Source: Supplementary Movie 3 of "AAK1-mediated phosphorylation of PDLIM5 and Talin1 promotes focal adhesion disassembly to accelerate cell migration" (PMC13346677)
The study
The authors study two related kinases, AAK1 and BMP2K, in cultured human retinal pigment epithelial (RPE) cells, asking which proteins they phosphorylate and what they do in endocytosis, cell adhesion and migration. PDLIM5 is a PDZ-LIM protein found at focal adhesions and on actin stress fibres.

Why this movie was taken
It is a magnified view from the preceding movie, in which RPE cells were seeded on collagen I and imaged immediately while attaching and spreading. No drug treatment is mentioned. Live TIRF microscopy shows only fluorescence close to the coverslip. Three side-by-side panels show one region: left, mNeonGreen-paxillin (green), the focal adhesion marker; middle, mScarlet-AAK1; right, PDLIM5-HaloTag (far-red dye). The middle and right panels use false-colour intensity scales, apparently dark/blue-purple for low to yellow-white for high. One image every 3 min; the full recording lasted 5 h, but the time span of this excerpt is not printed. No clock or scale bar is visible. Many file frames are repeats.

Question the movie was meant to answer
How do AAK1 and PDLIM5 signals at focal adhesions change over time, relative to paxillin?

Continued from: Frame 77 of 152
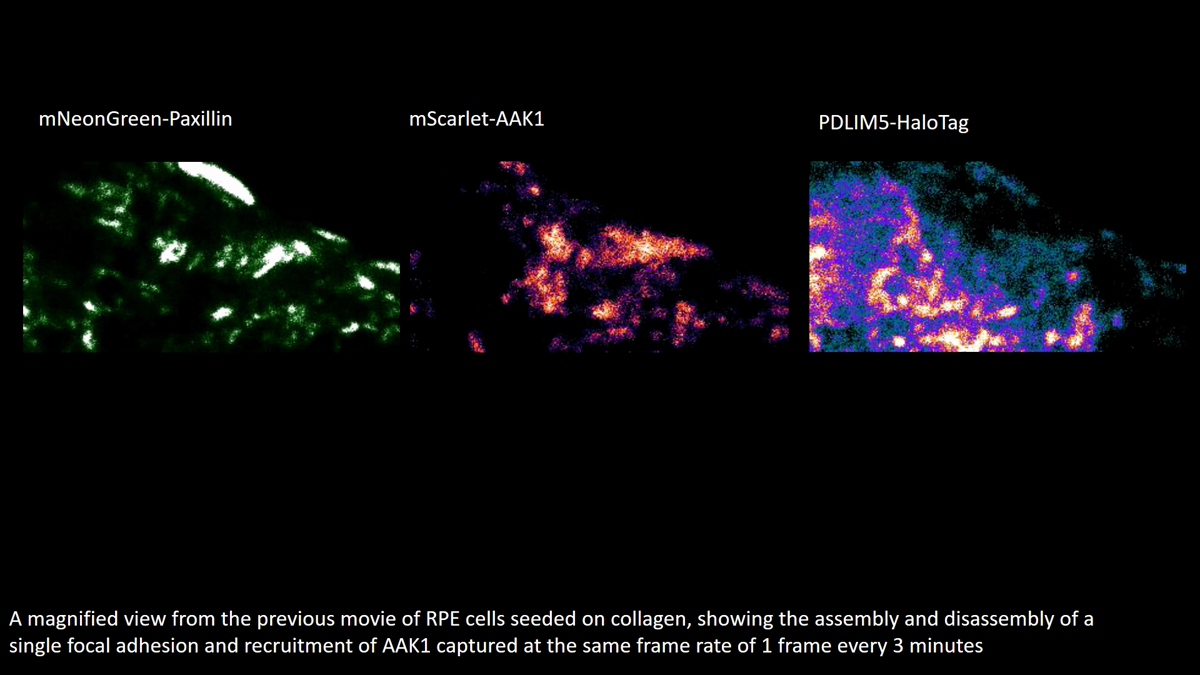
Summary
The RPE cell spreads on collagen by building paxillin-rich adhesions toward its edge and removing older parts. The file shows 26 distinct images, each repeated about three times, and starts over at frame 80. If consecutive 3-min images are shown, frame 77 is 75 minutes after frame 1; no clock confirms that none was skipped. At frame 1 the cell has a few compact paxillin and PDLIM5 contacts and almost no detectable AAK1. By frame 23 (about 21 minutes on that basis), the main adhesion is a large PDLIM5-filled wedge, with AAK1 confined to its thinning rear. By frame 44 (42 minutes), AAK1 occupies the wedge's rear and middle while paxillin and PDLIM5 persist in its body. By frame 62 (60 minutes), AAK1 covers nearly all of it, paxillin is fragmented and PDLIM5 is low. At frame 77, AAK1 and some paxillin still remain there, while a new, AAK1-poor adhesion is strong at the upper margin. Assembly probably depends on actin tension; AAK1 might promote removal through integrin endocytosis, but neither tension nor endocytosis was measured.

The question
The movie answers partly. PDLIM5 accompanies paxillin while the main adhesion grows (frame 23), and AAK1 is a late arrival linked to decline. Their order varies by place. At the wedge's rear, PDLIM5 falls before AAK1 builds up (frames 26–38). In the middle, AAK1 enters while both others remain, before most of their loss (frames 41–62). In the outer third, PDLIM5 and paxillin decline before AAK1 arrives (frames 44–62). The second adhesion loses PDLIM5, then gains AAK1, then loses paxillin (frames 53–71). At the lower contact, AAK1 appears as PDLIM5 makes its largest drop (frames 14–17). AAK1 therefore fits weakened adhesions better than it fits a universal trigger. Display thresholds and paxillin saturation may hide early changes, some paxillin disappears without visible AAK1, and AAK1-rich sites can retain paxillin. Causation is untested.

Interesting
First, AAK1 enters the main adhesion from its cell-facing end and spreads outward, sparing the tip (frames 23–62), then stays while paxillin fragments persist and partly regrow (frames 62–77). This could be delivery of AAK1 for integrin uptake, or conversion of the focal adhesion into a clathrin plaque on the same integrins, as seen in other cells (PMC10920918). I am fairly confident of the pattern, not its cause. Co-imaging clathrin and an integrin would separate the two: uptake removes the integrin, conversion keeps it.

Second, AAK1 forms a large patch below the main adhesion over diffuse paxillin, then fragments (frames 44–77). It could mark clathrin-rich membrane, or simply close contact with collagen. Confidence in the patch is high, in its identity low. Co-imaging AP2 and a membrane marker would distinguish these.

Third, bright interior PDLIM5 forms paxillin-poor clusters whose bulk shifts outward and partly out of view, leaving strands and an arc (frames 62–77), while the large upper adhesion has little PDLIM5 (frame 77). PDLIM5 may move between actin structures and adhesions rather than simply track adhesion size. However, the wider movie shows overlapping cells with unequal PDLIM5, so a neighbour could contribute. I am moderately sure of the mismatch, less of any exchange. Imaging actin and labelling single cells, with PDLIM5 photoactivation, would test it.

